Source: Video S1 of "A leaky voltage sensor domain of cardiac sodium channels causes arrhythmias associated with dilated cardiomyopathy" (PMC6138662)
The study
The authors make human induced pluripotent stem cells (hiPSCs) from a patient with dilated cardiomyopathy and arrhythmias, who carries the R219H mutation in the cardiac sodium channel Nav1.5 (gene SCN5A), and from his unaffected father, who lacks the mutation. They turn both into cardiomyocytes and compare their shape, electrical activity and contractile function.

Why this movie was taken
It is part of the basic check of the cardiac differentiation, done with a variant of the Wnt-signalling procedure. This file shows the control (WT) culture, from the father's cells; a companion file shows the R219H culture. It is a single greyscale view of a dense cell culture, apparently transmitted light with no fluorescent marker (the imaging method is not stated). No drug or stimulation is mentioned. The day of differentiation, frame interval, playback speed and scale are not given, and no clock or scale bar is visible in the frames supplied. The black side bands are only video borders.

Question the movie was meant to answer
What activity, if any, do the control cells show after cardiac differentiation, and where in the field and with what timing?

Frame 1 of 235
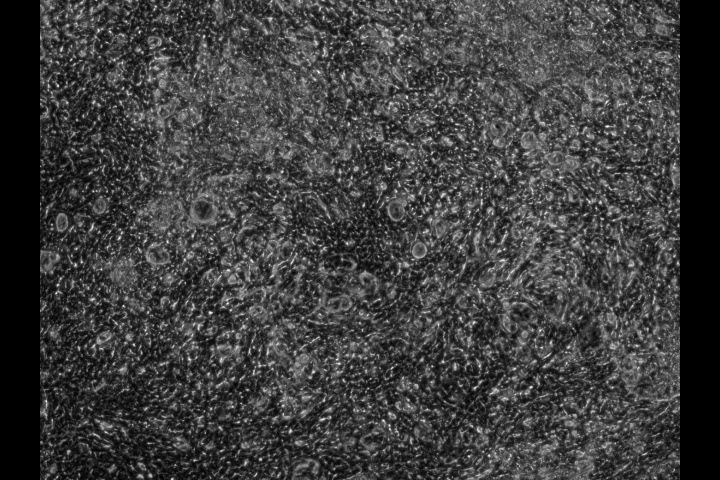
The father's cells, which lack R219H, have formed a dense, continuous sheet after Wnt-guided differentiation. In protocols of this kind, Wnt signalling is typically activated to push hiPSCs into mesoderm, then inhibited to favour cardiac fate, usually leaving some non-myocytes among the cardiomyocytes. Here, cell borders and refractile contents give the contrast. Cells pack tightly across the field and align locally into curved, streaming bands, notably right of centre, while hazier patches suggest thicker, piled-up tissue. The scattered round, bright-rimmed bodies are probably loosely attached or dying cells, or small vesicles or cysts. Without a marker, none of this identifies cardiomyocytes.

Function would be better evidence. Young hiPSC-cardiomyocytes commonly depolarise on their own; Nav1.5 carries much of the fast upstroke, calcium enters through L-type channels and triggers release from the sarcoplasmic reticulum, and sarcomeres shorten. Gap junctions pass the excitation between neighbours, so a coupled sheet can beat nearly together, and even non-contractile cells can be tugged along.

The movie therefore tests whether this control tissue contracts unprompted, where, and how regularly. One still cannot tell rest from mid-contraction, so this frame serves only as the positional reference for later displacement.

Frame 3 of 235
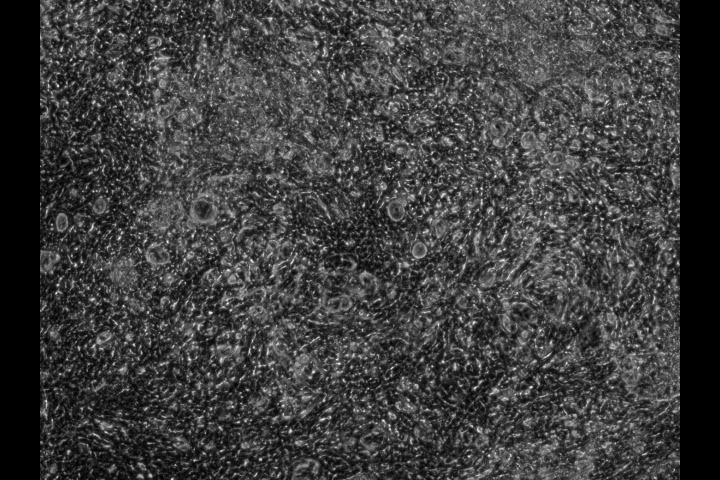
The sheet is mechanically quiet over this short interval: no convincing contraction has started. The two round bodies near the centre, the ring-like structures below them and the aligned cells to their right all keep their spacing, and the small differences in fine texture have no shared direction, as a shortening patch pulling on its neighbours would produce.

This fits tissue in the pause between beats, when cytosolic calcium is low and the sarcomeres are relaxed, if this is indeed beating muscle. It equally fits cells that do not contract, or an interval simply too short to catch slow movement, since the frame rate is unknown. A held contraction is also not excluded, because two matching positions do not show which state is rest. Electrical activity without visible shortening would be missed here too. So the stillness says nothing yet about whether cardiac differentiation worked.

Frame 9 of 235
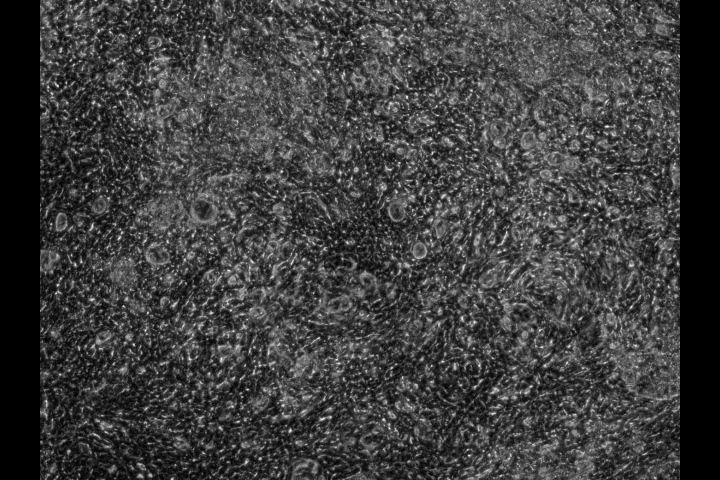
The control sheet makes its first contraction, and it is not confined to one patch. Movement begins at frame 7 and is near its height at frames 8–9 in the whorl right of centre, where the outer streaks are drawn inward and crowd into tighter arcs. They slide by roughly a tenth of a round body's width, while tissue on the opposite side of the dark pocket moves the other way, so the two sides converge on the band beside it. A weaker convergence appears just below the ring-like structures, and the left side starts to move at the same time.

Converging motion is what shortening cells produce as they pull on attached neighbours; stage drift would carry everything one way. The two central round bodies shift less than half as far as the whorl edge, so they are probably being pulled along. Spontaneous depolarisation, calcium release and sarcomere shortening would explain the nearly simultaneous start, with gap junctions coupling the cells, though neither voltage nor calcium is recorded.

Return to the earlier pattern, then repetition, would be needed to call it a beat. The earlier stillness now looks more like rest than a held contraction.

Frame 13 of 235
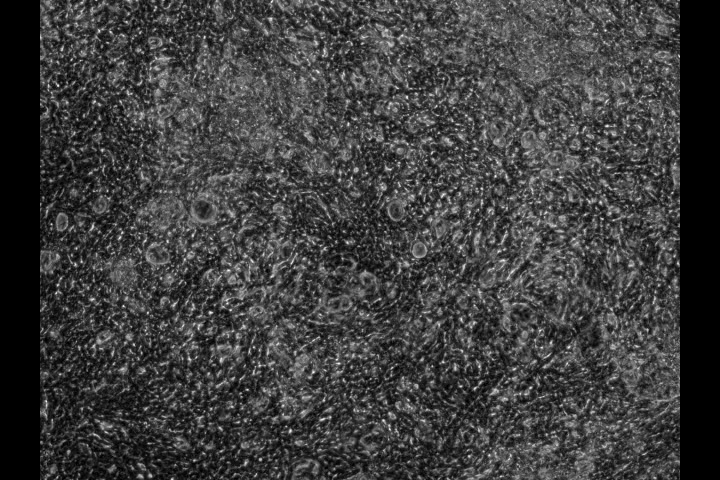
The whorl cells are relaxing while other parts of the sheet are still shortening. The whorl's streaks spread back from frame 10 and have lost about four-fifths of their displacement by frame 13; the two central round bodies return with them. Over the same frames the hazier, thicker-looking patches away from the whorl keep moving and reach their greatest displacement only at frames 12–13.

These late patches began moving within about a frame or two of the whorl, so they differ more in how long they take to peak than in when they start. In the hazy patch on the left, cells converge on the patch itself, which suggests local shortening and not just recoil from the whorl. Thicker tissue or slower calcium handling could explain the lag. The whorl may also hold these cells stretched until it lets go.

If this is cardiomyocyte relaxation in the whorl, SERCA would be pumping calcium back into the sarcoplasmic reticulum and the sodium–calcium exchanger expelling some, so cross-bridges detach and stretched neighbours recoil. Recovery of the sheet is therefore incomplete at frame 13 because its parts run on different schedules. Only a second contraction can establish rhythm.

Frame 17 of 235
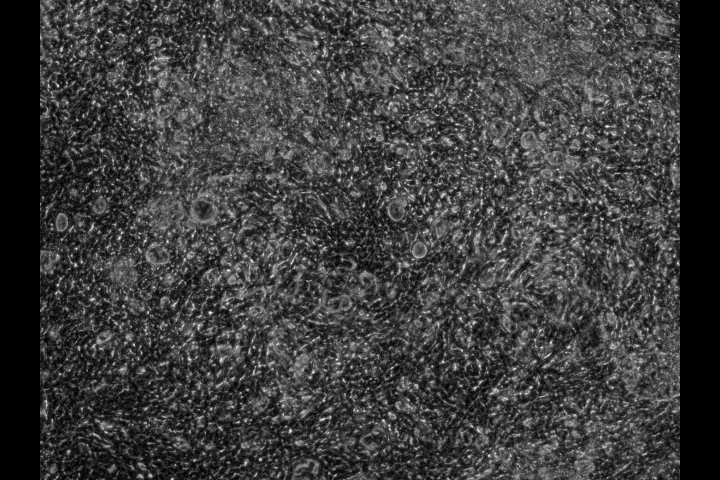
The slower parts of the sheet now relax too, so the whole field comes to rest. The hazier patches away from the whorl, still near full displacement at frame 13, fall back steeply through frames 14–15, and the left side returns with them. By frame 17 every region lies close to where it was before the contraction, and the whorl, which recovered first, shows no new tightening.

The left side was therefore part of the beat: it moved less than half as far as the whorl and let go later. Those cells may shorten weakly, or may be non-myocytes pulled by contracting neighbours; displacement alone cannot separate these.

In the whorl, the deformation appeared within about two frames and took about five to fade. That asymmetry is common in heart muscle, where calcium release is abrupt but its removal and cross-bridge detachment are slower; elastic recoil of attached neighbours could also contribute. Calcium is not measured, so this remains inference. The tissue is probably entering a pause between beats, but one contraction still gives no rhythm.

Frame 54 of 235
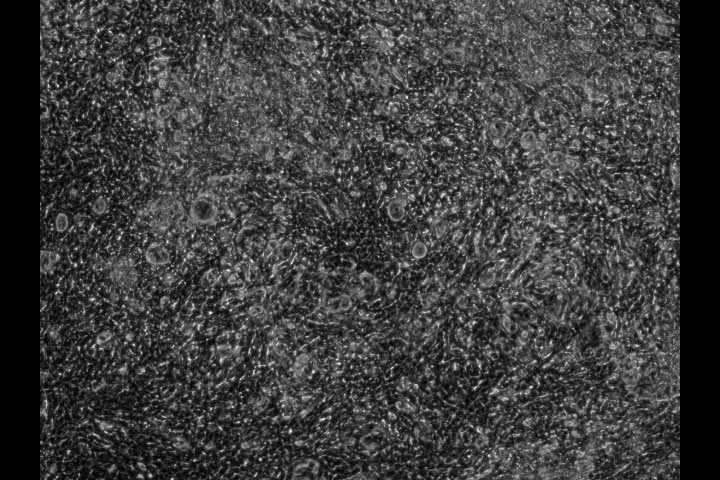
The control tissue has contracted twice more, so the first deformation was a genuine beat and it recurs. The whorl tightens at frames 23–25 and again at 40–42, in each case loosening over about five frames and settling before the next. Counting the beat at frame 8, the two intervals are both about 16–17 frames, so the rhythm so far is steady.

Each beat repeats the same order: the whorl and the tissue converging on it peak first, then the hazier patches peak about four frames later, then everything lies still. The same cells thus seem to shorten in the same sequence each time, as expected if one self-generated trigger excites a coupled sheet. No stimulation is mentioned, so pacemaking by the cells themselves is the likeliest cause. Whether the trigger starts inside or outside the field is not visible.

At frame 54 the sheet matches its resting shape to within a tiny fraction of a cell. That close return argues against sustained contracture or net remodelling, and suggests that calcium is cleared and cross-bridges release fully between beats.

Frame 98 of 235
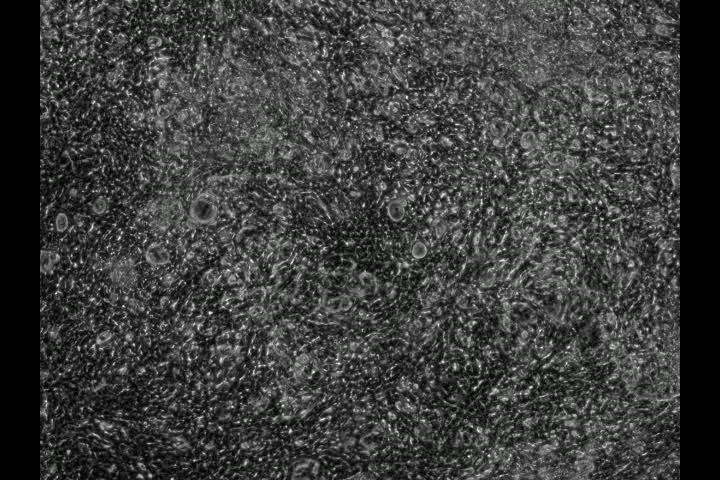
The control sheet keeps beating with the same pattern. The whorl contracts around frames 55, 71 and 86, each time tightening within one to two frames and loosening over about five, while the hazier patches peak about four frames later and the left side moves with them to a smaller extent. At frame 98 all of these regions are back at rest.

Since the beat near frame 41 the intervals have been about 14, 16 and 15 frames. Spontaneous pacing usually varies a little from beat to beat, because each cycle depends on how fast pacemaker-like cells drift to threshold, so this scatter is no evidence of arrhythmia.

Beat size is also steady: the whorl moves nearly as far at each contraction, which suggests that calcium release is restored fully during the pause, although calcium is not recorded. Repeated contraction has neither detached nor visibly rearranged the sheet.

Spontaneous, recurring shortening across most of the field supports functional, coupled cardiomyocytes here. It does not show how many cells are myocytes, because non-contractile cells attached to beating neighbours would move as well.

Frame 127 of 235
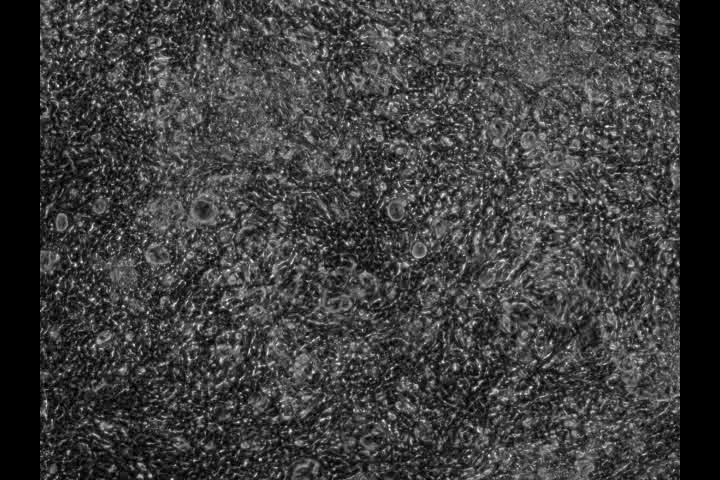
The sheet beats twice more, around frames 102 and 118, without visible fatigue or contracture. In the second beat the whorl's streaks hold their resting layout to frame 117, are drawn into arcs by 118–119, are already loosening at 121 and have nearly settled by 124. The hazier patches and the left side reach their greatest displacement around frames 123–124, when the whorl has almost relaxed, and by frame 127 they are nearly at rest too.

The intervals are again about 16 frames, and all beats since the start lie 14–17 frames apart. The quiet spell before each beat fits pacemaker-like cells drifting slowly towards threshold between action potentials, although voltage is not measured.

The fixed order, with early tissue around the whorl and late tissue in the hazy patches, persists unchanged. A lag of about four frames in peak, with a much smaller lag in onset, points to slower or longer shortening in the late tissue more than to slow conduction into it. Mechanical loading between neighbours could contribute, since each part pulls on the other while it shortens.

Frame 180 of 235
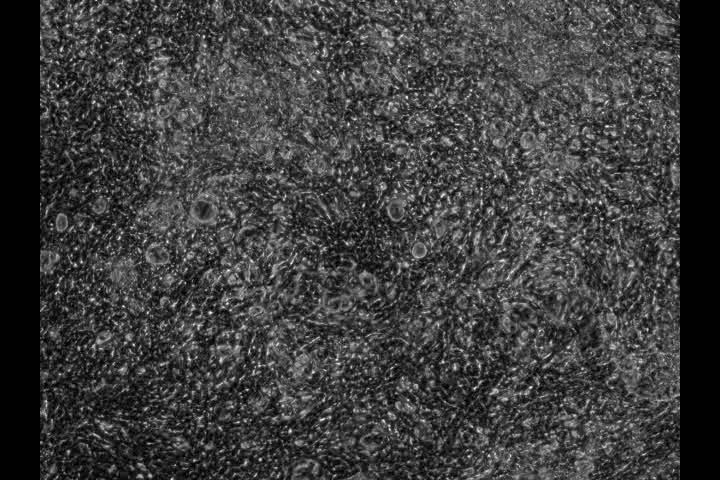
The steady rhythm is broken once by an early, weaker beat. The whorl contracts around frames 135 and 149 as before, but contracts again at 157, only about 8 frames after the previous onset and before the tissue has fully relaxed. This shortening is about a third smaller than usual in the whorl and in the hazier patches. The next beat, around frame 173, follows after about 16 frames and has its normal size.

A premature excitation would explain this. In heart muscle the strength of an early beat depends on the time since the last one, a property called mechanical restitution (PMC4552858), probably because calcium release has not fully recovered. The return after one ordinary cycle, with no longer pause, suggests that the early beat reset the pacemaker. An occasional early discharge of that pacemaker is equally possible. Lost frames would shorten an interval but would not weaken the contraction.

The early beat moves the tissue in nearly the same directions as the others, so nothing here shows a separate origin. One such event in the father's cells is no sign of disease. By frame 180 the sheet is again near its resting shape, arguing against detachment or progressive contracture.

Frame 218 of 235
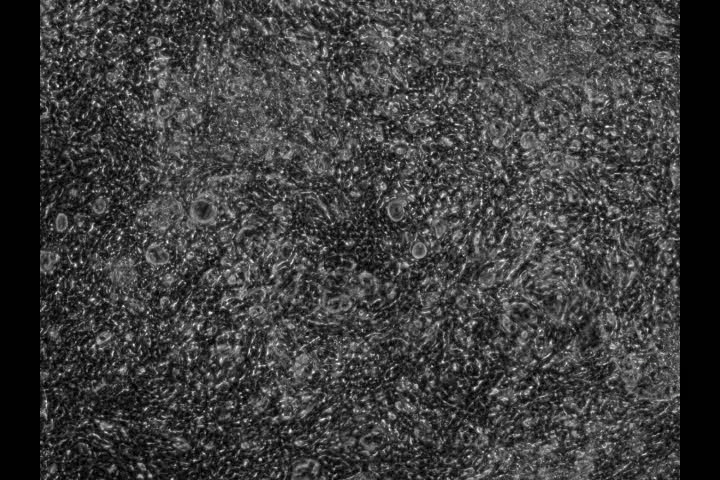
The control tissue is back in its regular rhythm, with no sign of failing relaxation or remodelling. The whorl contracts around frames 189 and 206; at the second beat its streaks crowd into arcs at 206–207, loosen through 208–212 and change little from 213 to 218. The hazier patches and the left side follow, peaking about four frames after the whorl each time.

The intervals, about 16 and 17 frames, match those before the early beat, and both contractions are of ordinary size. The early beat therefore left no lasting disturbance: there is no run of further premature beats, no pause and no alternation between strong and weak beats, which might be expected if calcium cycling had become unstable.

At frame 218 the oval outline by the dark pocket and the two central bodies lie where they did at frame 180. The repeated return to rest suggests that calcium clearance keeps pace with each beat, although calcium is not measured. Shortening is largest around the whorl, while regions that move less could hold fewer myocytes or more firmly tethered ones.

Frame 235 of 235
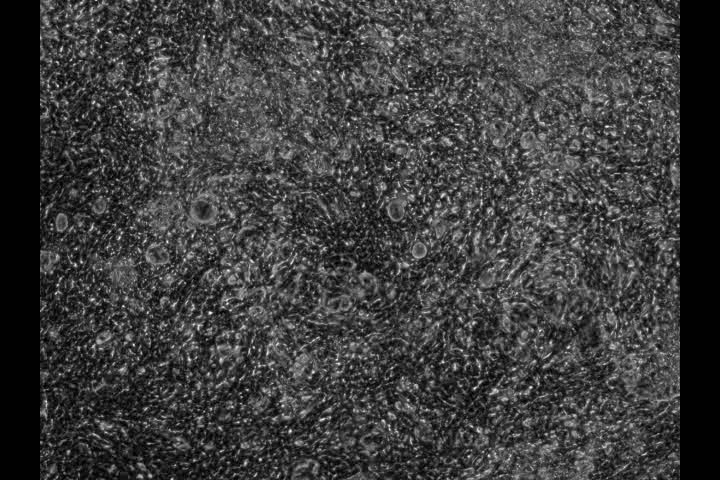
The sheet beats once more, on time. The whorl's streaks hold at frame 221, are drawn into arcs at 222–224, then spread back and are at rest by about 229; the hazier patches peak near frame 227 and settle by about 231. The interval since the preceding beat is about 16 frames, in line with the rest of the record.

From frame 231 to 235 the whorl and the oval outline barely move and the outline keeps its sharpness, so no new contraction has begun. The movie ends two or three frames before the next beat would be expected.

The resting shape at frame 235 differs from that at the start by only a very small shift, much less than the movement in a beat, so the whole series leaves no contracture or visible rearrangement.

Overall, the father's cells form a culture with recurrent, reversible contraction that is probably self-paced. Displacement is largest around the whorl but spreads over most of the field, with a consistent early-then-late order. Myocyte fraction, trigger site and rate in seconds remain unknown.

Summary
The father's cells sustain recurrent, reversible contraction that is probably self-paced. In beating myocytes, depolarisation triggers calcium entry and release, sarcomeres shorten, and calcium removal permits relaxation; the movie shows only the mechanical result. Displacement is largest around the whorl of aligned cells right of centre, but most of the field moves with every beat.

There are 15 contractions, with onsets near frames 8, 24, 41, 55, 71, 86, 102, 118, 135, 149, 157, 173, 189, 206 and 222 (each ±1). Intervals are 14–17 frames, averaging about 16, except 149 to 157, which is about 8. The whorl deforms within 1–2 frames and falls to half its displacement about four frames after onset. The hazier, thicker-looking patches start within about a frame or two of the whorl but peak about four frames later, so the whole sheet needs roughly 8–10 frames to come to rest. The resting shape hardly changes from start to end, so there is no lasting contracture or detachment, and no new beat has begun at frame 235.

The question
The control culture contracts repeatedly, with no stimulation mentioned, which supports functional, coupled cardiomyocytes after differentiation. Timing in frames is clear: a fairly regular beat about every 16 frames, with one early beat near 157. Location is also fairly clear: contraction is coordinated across most of the field, strongest and earliest to peak around the whorl, later in the hazier patches, and weaker but present on the left. Displacement cannot separate contracting cells from cells pulled by neighbours. Rate in seconds, trigger site and myocyte fraction cannot be determined, and nothing here compares control with R219H.

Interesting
First, the beat near frame 157 comes at about half the usual interval, is about a third weaker, and is followed after about 16 frames by a beat of normal size. This fits a premature excitation that caught calcium release before full recovery and reset the pacemaker; early beats in heart muscle depend in this way on the preceding interval (PMC4552858). The short interval and smaller size are fairly certain, the cause is not. Lost frames would not weaken the beat. Longer recordings with voltage dye or a multielectrode array would show where such beats start.

Second, the whorl and the hazier patches begin almost together but peak at different times. The delay is fairly certain, its reason unknown: slower calcium handling, thicker tissue, or the whorl stretching its neighbours until it relaxes. In other unpaced hiPSC-cardiomyocyte sheets, contraction began at multiple sites although excitation spread from one region (PMC7511828), so motion order need not follow electrical order. Simultaneous calcium or voltage imaging, followed by troponin T and connexin-43 staining, would separate these.

Third, the cells visibly slide within the sheet and converge on the band beside the dark pocket and on a second spot below the ring-like structures, while outlines there stay about as sharp. I am moderately confident that these are centres of local shortening; thickening in depth is not excluded. Traction-force microscopy should show force building toward them, and softer substrates should increase the movement.

